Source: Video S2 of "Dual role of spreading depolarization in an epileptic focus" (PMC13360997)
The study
In urethane-anaesthetised rats, an epileptic focus is made in parietal cortex by local injection of 4-aminopyridine plus gabazine. SDs are evoked separately by high-potassium solution on visual cortex, 3-4 mm caudal to the focus. The authors test how SD and epileptic activity interact.

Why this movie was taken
To follow SD across the cortical surface electrically and optically. Top: electrocorticographic (ECoG) field potential common to the array; green marks a detected seizurelike event (SLE), blue the segment enlarged in the middle panel; the red line appears to be current time. Bottom: DC field-potential traces from 60 electrodes (6 x 10, 0.4 mm apart) over a colour map, apparently the intrinsic optical signal (IOS; camera 1 frame/s); no colour key is given. The red circle is unlabelled, probably the focus border. In the paper's matching figure, potassium was applied left of the array. Bars: 10 s, 2 mV (top); 1 s, 2 mV (middle); 0.4 mm, 40 s, 20 mV (bottom). No clock is printed.

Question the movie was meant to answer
Where and when do DC potential, optical signal and spiking change across the array, inside and outside the circle?

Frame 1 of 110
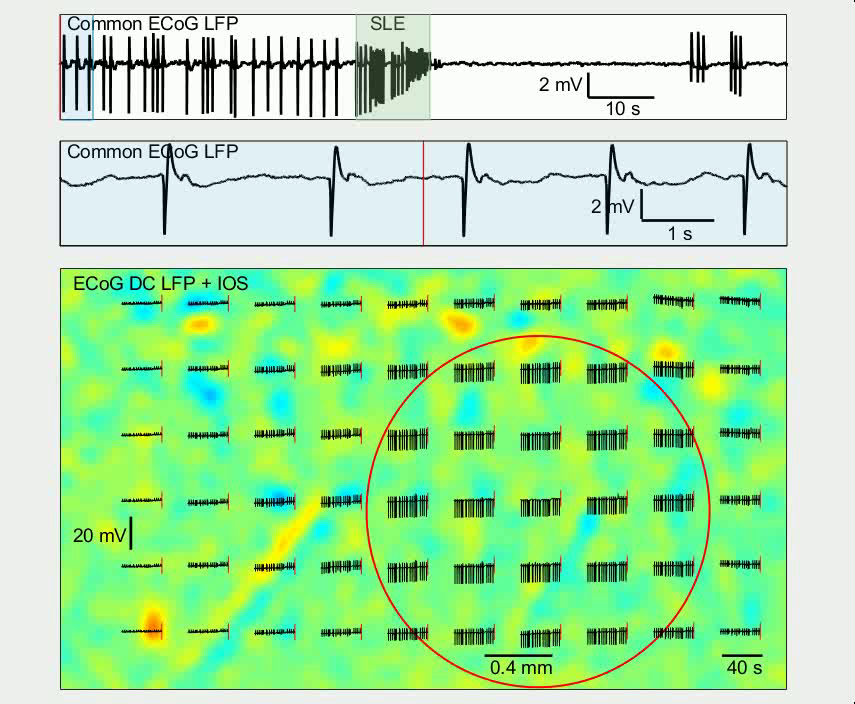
The cortex under this array is a sheet of excitatory pyramidal cells held in check by GABAergic interneurons, with astrocytes and vessels clearing potassium and supplying energy. In the focus, 4-aminopyridine blocks potassium channels and so prolongs transmitter release, while gabazine blocks GABA-A inhibition; local networks can then discharge together. The experiment asks what happens when SD, a slowly travelling near-complete depolarization of neurons and glia, meets this hyperexcitable patch. In other work, SD produces a large negative DC shift, silences activity and alters light reflectance through cell swelling and blood-volume changes.

At present the focus is in an interictal state: its neurons fire synchronous, sharp, mainly negative spikes about every 2 s, with a quiet baseline between them. The spikes are largest on electrodes inside the circle and shrink to almost nothing toward the potassium side, supporting the guess that the circle outlines the focus. The DC baselines are nearly flat and the IOS is patchy without a coherent front, so no SD is evident within the array; the oblique streaks are probably vessels. The overview trace already plots an SLE about 45 s ahead, followed by near-silence, but the cortex has not reached it yet.

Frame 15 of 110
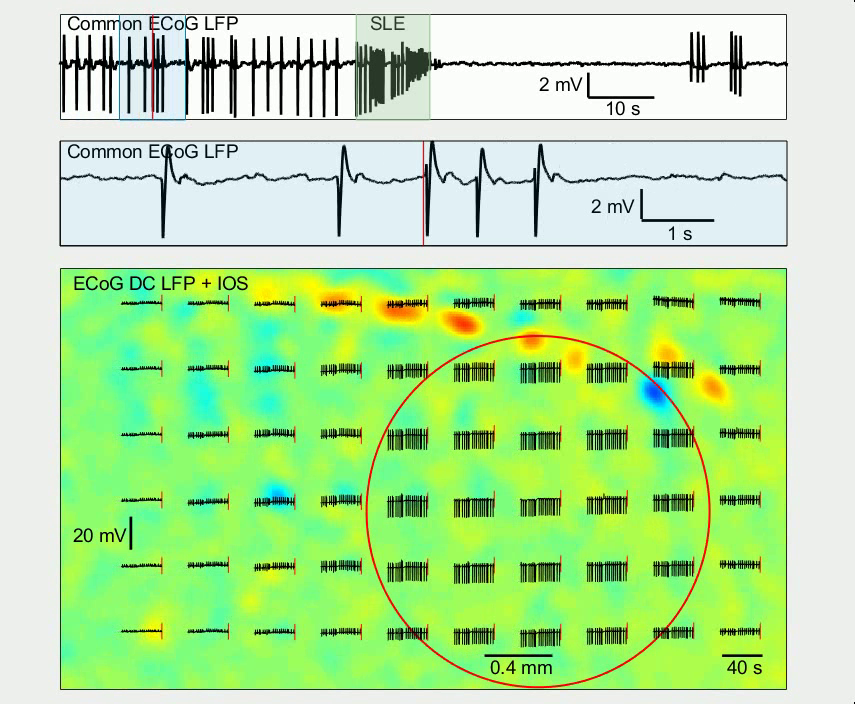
The focus stays interictal over these roughly 14 s, but its firing is less regular than the steady 2 s rhythm I described. Its neurons now discharge singly or in short groups: a spike pair has passed, and a group of three, 0.7-0.8 s apart, is just starting, which the plotted trace shows will be followed by more than 3 s of quiet. Probably each discharge recruits the disinhibited pyramidal network until potassium-driven afterhyperpolarization and transmitter depletion hold it off, with groups forming when recovery is quick. Pairs and short groups also occur in the study's companion recording of a focus without SD, so this is not clear build-up to the seizure, still about 30 s away.

Spikes remain largest inside the circle, and DC baselines stay nearly flat even on the potassium side, so SD has not visibly entered the array. The optical spots along an arc at the focus border swell and reverse sign without advancing, which suits vessel pulsation or slight brain movement better than a depolarization front; the abrupt switch after frame 10 is not tissue, because the optical maps of frames 1-10 show the same sequence as those from frame 11.

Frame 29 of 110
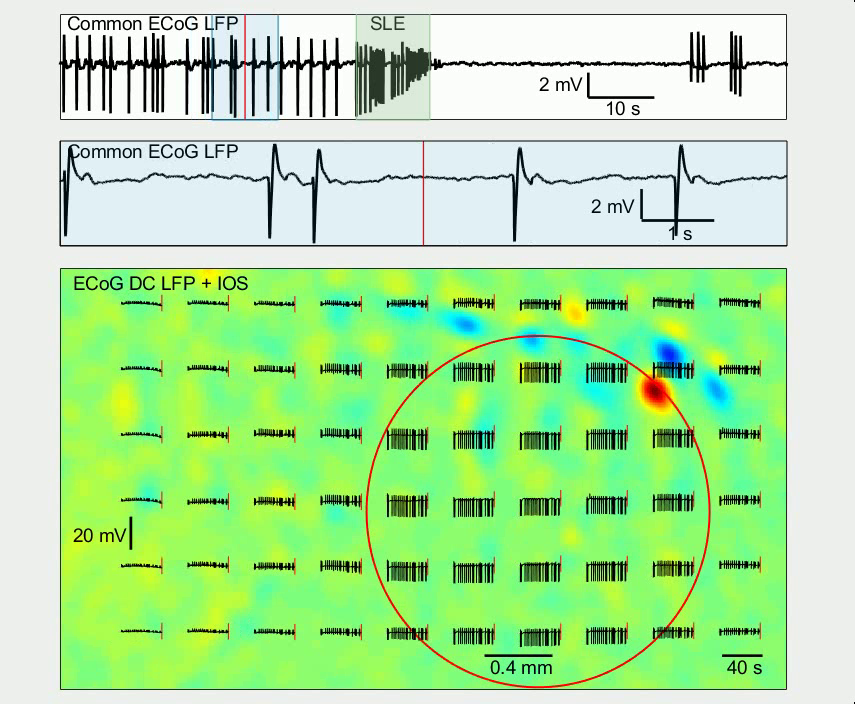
The focus remains interictal, and its firing now looks governed by how much each burst costs. Over these 14 s its neurons finished the first group of three, stayed quiet for about 3.6 s, then fired a single discharge, another group of three and a pair. Pauses after pairs and groups last about 2.8-3.6 s, against roughly 2.4 s after the single discharge. This modestly supports the recovery idea from earlier: after several discharges the network probably carries more afterhyperpolarization and transmitter depletion. Spike amplitude holds steady, and the plotted trace returns to single discharges about every 2 s before the SLE, now some 17 s away, so grouping still does not look like escalation.

The tissue shows no SD. DC baselines remain nearly flat, with a downward drift of at most about 2 mV on the potassium-side electrodes, too small to call an onset. Paired opposite optical spots recur at the same places on the focus border, on a cycle of about 10 s, again fitting vessel or brain movement rather than a travelling front.

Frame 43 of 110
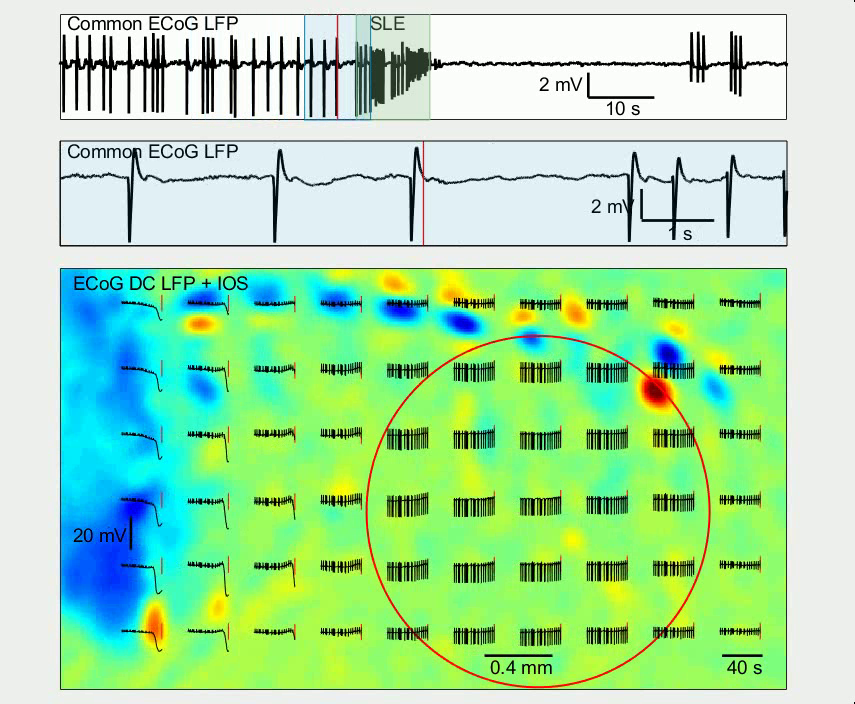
SD has now entered the array from the potassium side. Neurons and glia there are depolarizing en masse: the nearest electrode column fell from about 34-37 s by roughly 12-16 mV, the second followed at about 38-40 s, and the third has already dropped about 10 mV in the lower-middle rows, which lead by a second or two. Probably each depolarized patch releases potassium and glutamate that tip the next one over. Columns follow each other about 3 s apart per 0.4 mm, an apparent 7-8 mm/min; published values range from 3-5 [PMC6734429] to 5-10 mm/min [PMC13072004], and the front is too nearly parallel to the columns for tilt to inflate this much. Just ahead of it, tissue shows a small positive DC shift, a few mV, probably current drawn toward the depolarizing zone.

A broad IOS change spreads from the same side but lags the DC front by about two columns, as expected if swelling and blood-volume changes follow ion fluxes. The paired spots along the arc strengthen without advancing, so vessel or brain movement remains likelier there.

The focus has not depolarized; it still fires large single spikes about every 2 s. The plotted SLE starts in some 3 s, with SD close but still outside the circle, so potassium spreading ahead of the front may help trigger it.

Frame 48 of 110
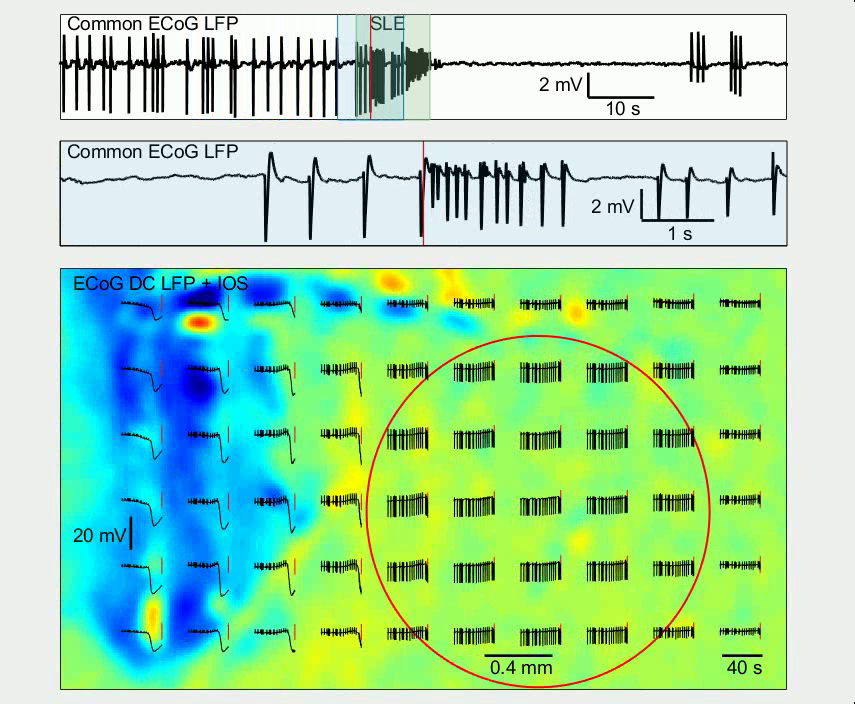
The focus has crossed from interictal firing into a seizurelike event just as SD reaches its potassium-side edge. After a 3 s pause, its neurons fired spikes at 0.6-0.8 s intervals, much like the earlier groups. This time the fourth discharge, happening now, opens a fast burst that the plotted trace shows continuing at several spikes per second.

Neurons and glia in the third column have depolarized, and the fourth, just outside the circle, passed halfway at about 45 s, as the first of these discharges fired; it is now near its trough, about 15 mV down. Focal traces were still flat, or slightly positive at the near edge, when the event opened, and only that edge is now beginning to slip. So this part of the seizure begins in tissue not yet depolarized. Potassium and glutamate spilling ahead of the front probably cut recovery between bursts; in rat cortex, neurons fire faster for seconds before high-potassium SD silences them [PMC13072004]. One movie cannot exclude coincidence.

The front covers 0.4 mm in about 3 s. Behind it, the first column is already nearly half repolarized, and the main IOS change follows into the third column, with a faint opposite-sign rim near the DC front, possibly an early optical phase.

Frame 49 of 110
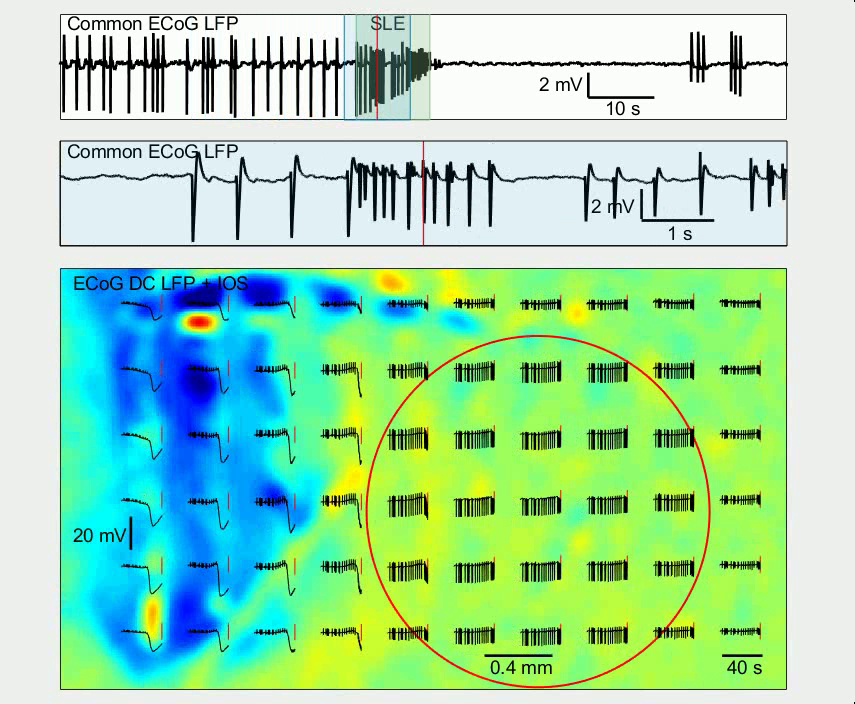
The focus is now in the fast phase of the seizurelike event: in about 1 s its neurons fired roughly seven further discharges, at first 0.1-0.15 s apart and then about 0.2 s. The network is therefore re-igniting long before the 2-4 s recovery that limited it between interictal discharges. The earliest spikes after the opening discharge are much smaller, and amplitude partly recovers as intervals widen. Probably each early volley catches many pyramidal cells still refractory or their terminals depleted, although the common trace could also shrink if sites fire less synchronously.

The fourth electrode column, just outside the circle, is at its trough, about 15-17 mV down in the middle rows, while the third column has passed its own and is climbing. SD is also crossing the focus border: in the middle rows of the fifth column, just inside the circle, the baseline has slipped about 5 mV beneath the crowded spikes. The rest of the focus keeps a nearly flat DC baseline, so it still has the ion gradients needed to fire. The IOS has hardly advanced.

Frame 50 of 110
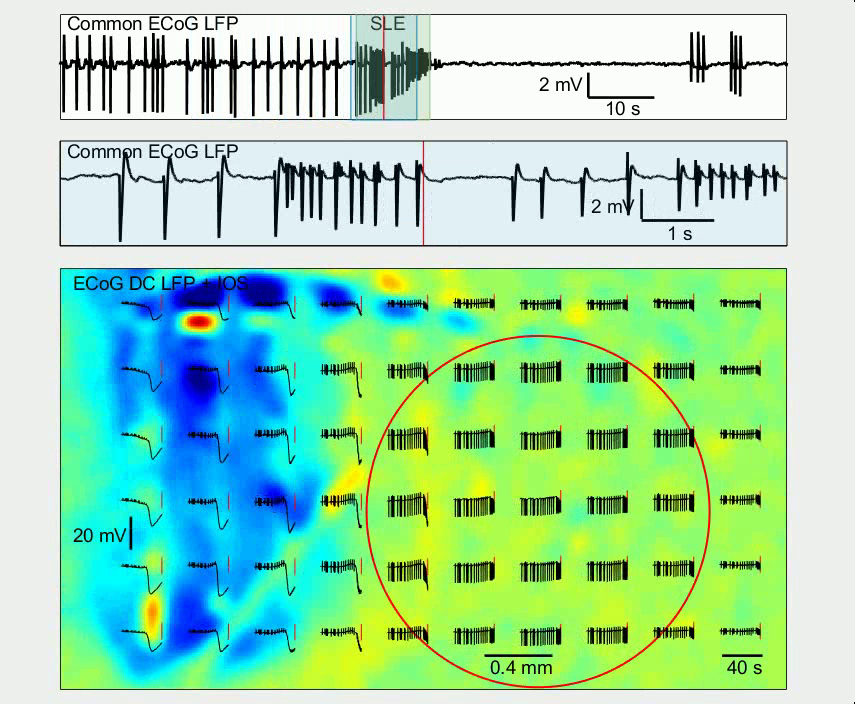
The first fast burst of the seizurelike event is running down. Over about 1 s the focus fired only four or five discharges, their spacing stretching from 0.13-0.2 s to 0.3 s, and the plotted trace shows a pause of about 1.3 s next. Spike size has hardly fallen, so each discharge still recruits much of the network while re-ignition takes longer. That suits afterhyperpolarization and transmitter depletion building up across the burst. A wholesale SD shutdown is unlikely, because the trace shows firing resuming and most of the focus keeps a nearly flat DC baseline.

SD is now inside the circle. In the fifth column's middle-to-lower rows, neurons and glia have depolarized almost fully, with the baseline about 11 mV down, and the sixth column there is just starting to follow. Losing this near strip may help the burst run down, though the steady spike size says most of the focus still takes part. The fourth column is at its trough. The IOS deepens slightly in the middle of the third column, trailing the DC front by about two columns.

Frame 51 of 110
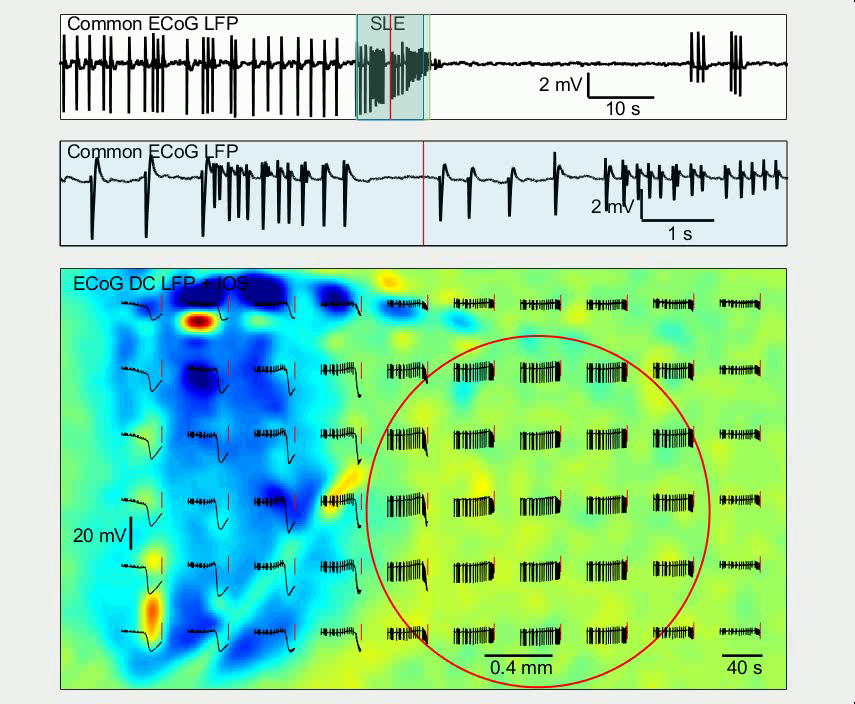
The focus is in the pause between two bursts, and its network has fired no discharge for about 1.1 s. The field dips after the last spike and then climbs slowly to a flat baseline, as if afterhyperpolarization were wearing off and transmitter stores refilling. This is probably not SD silencing of the whole focus: its far half keeps a flat DC baseline, and the plotted trace shows firing resuming about 0.2 s from now. It will restart with four discharges 0.4-0.7 s apart, then a second fast burst, repeating the opening sequence but with smaller spikes. Refractory tissue, or fewer cells left to recruit as SD advances, could each explain that loss.

SD is advancing through the pause. Neurons and glia in the fifth column's middle-to-lower rows have reached their trough, about 13 mV down, and those in the sixth, well inside the circle, are about halfway through their fall. Behind the front, cells are recovering: the third column has been climbing for several seconds and the fourth is starting to turn upward. The IOS edge spreads slightly toward the fourth column, still trailing the DC front.

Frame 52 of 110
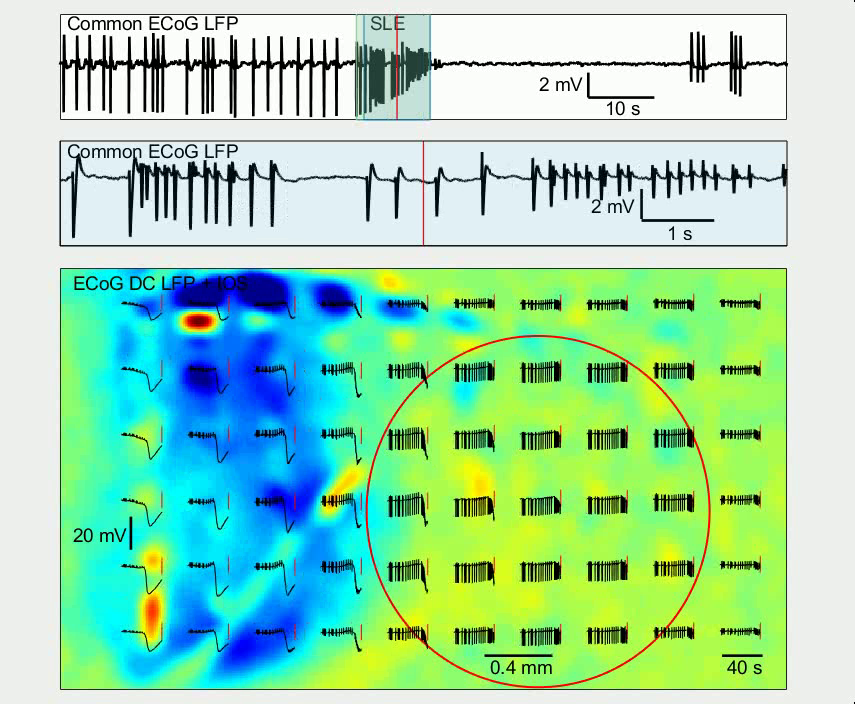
The focus has resumed firing after its pause: its neurons produced two discharges about 0.4 s apart, and a third is imminent. The pause did not restore full spike size. The first discharge is a little smaller than the last ones in the fast burst, the second smaller again, and both are clearly below those that opened the seizurelike event. Since triplets with 0.7-0.8 s gaps kept their amplitude before SD arrived, brief refractoriness alone now looks less likely. The electrode traces suggest a simpler cause: spikes have almost vanished in the depolarized fifth column and are shrinking in the sixth, yet keep nearly their full size in the far columns of the focus. SD is therefore removing recruitable tissue from the near side, while the undepolarized remainder still discharges strongly.

The sixth column's middle-to-lower rows have now depolarized by about 11 mV, so SD has crossed another 0.4 mm since the burst ended. The seventh column is at most beginning to slip, and tissue beyond stays flat. Behind the front, the third column keeps repolarizing and the fourth is just turning upward, as its cells probably begin pumping ions back. The IOS still trails, with little change.

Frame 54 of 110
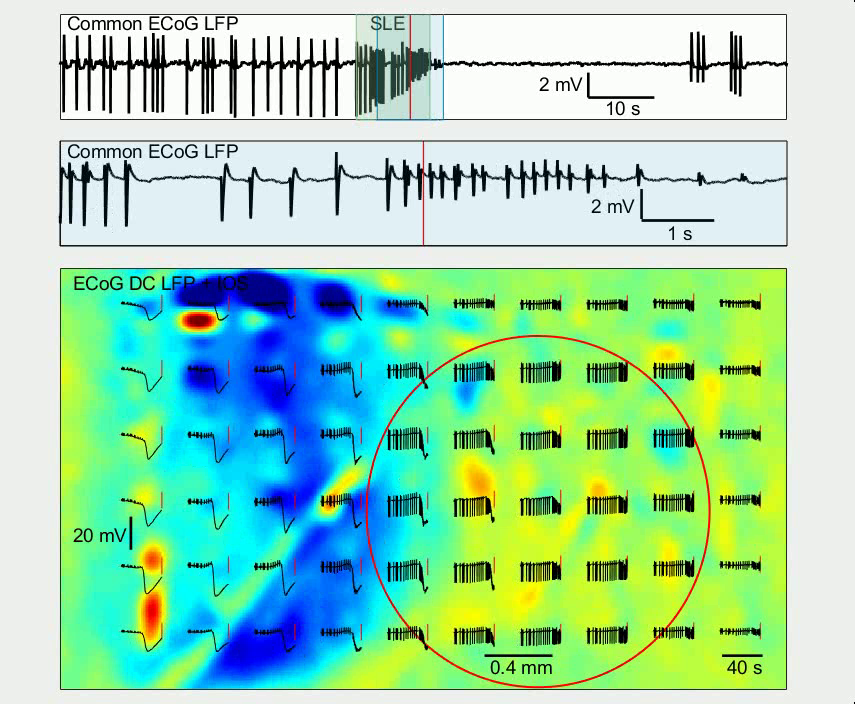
The focus has begun the second fast burst of its seizurelike event while SD moves deeper into it. Over about 2 s its neurons fired two more discharges roughly 0.6 s apart; then, 0.7 s later, the burst opened, with intervals shortening to about 0.2 s. Negative spikes are smaller from the start and shrink across these first volleys. Loss of recruitable cells to SD is the likelier reason: electrode spikes are gone in the fifth and sixth columns and reduced in the seventh, but still close to full size in the eighth and ninth. Refractoriness could add to it. The fourth discharge carried an unusually large positive phase, perhaps because depolarized sites changed the current sources and sinks in the common trace.

The sixth column's middle-to-lower rows are now fully depolarized, having followed the fifth by only about 1.5-2 s, so SD did not slow on entering the focus. The seventh is starting to fall there. Columns beyond stay flat and sustain the firing. The fourth column keeps repolarizing, and the main IOS change now reaches the circle's near edge, two or more columns behind the DC front. The plotted trace shows the seizure fading in about 3 s.

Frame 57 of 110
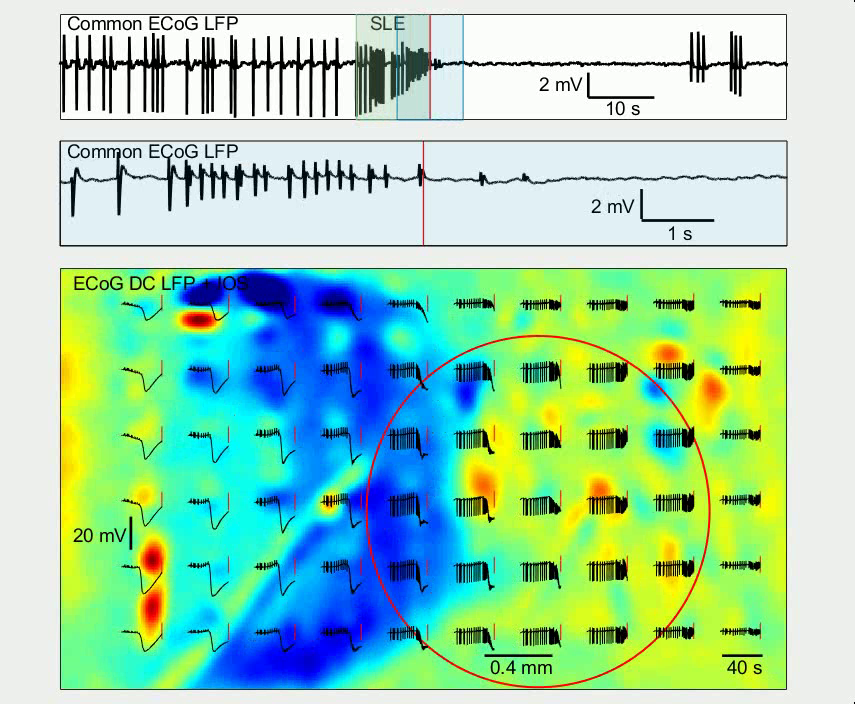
The seizurelike event is dying out as SD takes over most of the focus. Over these 3 s its neurons fired two quick runs, mostly 0.15-0.2 s apart with a gap of about 0.3 s between them. The intervals then widened to nearly 0.5 s, while the negative spike shrank until the latest discharge is mostly positive. The detected SLE ends here, with only two small discharges plotted ahead.

The fifth and sixth columns are fully depolarized in their middle rows, the seventh is most of the way down and the eighth is now dropping steeply, so neurons and glia across most of the focus have lost, or are losing, the ion gradients needed to spike. Only the far edge, around the ninth column, and the tissue beyond still hold a flat DC baseline. Spikes there stayed near full size during the burst, so the network probably fails because too few recruitable neurons remain to synchronize, rather than because every cell tires, although ordinary seizure fatigue could contribute. The IOS change now covers the fifth column, two to three electrodes behind the DC front.

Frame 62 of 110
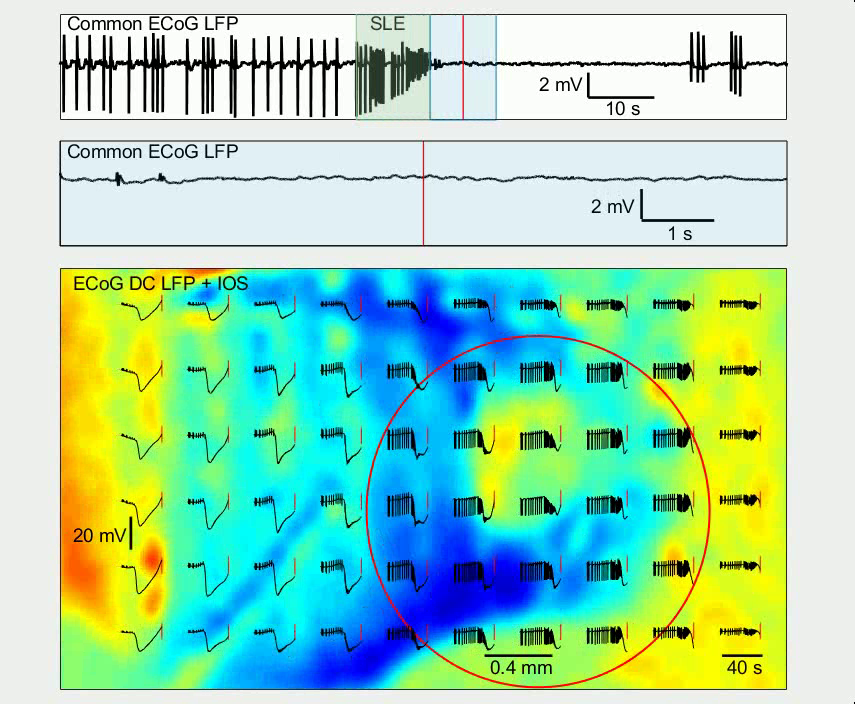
The focus has fallen silent as SD completes its crossing. Its network produced only two small discharges, in the first 1.5 s, and the common trace has been nearly flat for the 3.5 s since. The drugs should still be present, so the likely cause is that neurons across the focus are too depolarized, with sodium channels inactivated, to fire together. The eighth column depolarized around 56-57 s and the ninth, at the far edge, around 58-60 s, just after those last discharges; the tenth, outside the circle, is only beginning to fall. It is quiet too, as expected if its small spikes depended on the focus. The sixth column is already repolarizing fast and is back near baseline in one middle row, so the block is about to lift on the near side.

Inside the circle the optical response no longer follows the electrical front evenly. It spreads around a central patch near the sixth and seventh columns, strongest below it, although electrodes there show the DC fall. Perhaps seizure-driven blood flow, swelling or the injection itself altered the optical response there. Behind the front, the third to fifth columns keep repolarizing as their cells probably pump ions back, while tissue nearest the potassium shifts to the opposite optical sign, possibly a later vascular phase.

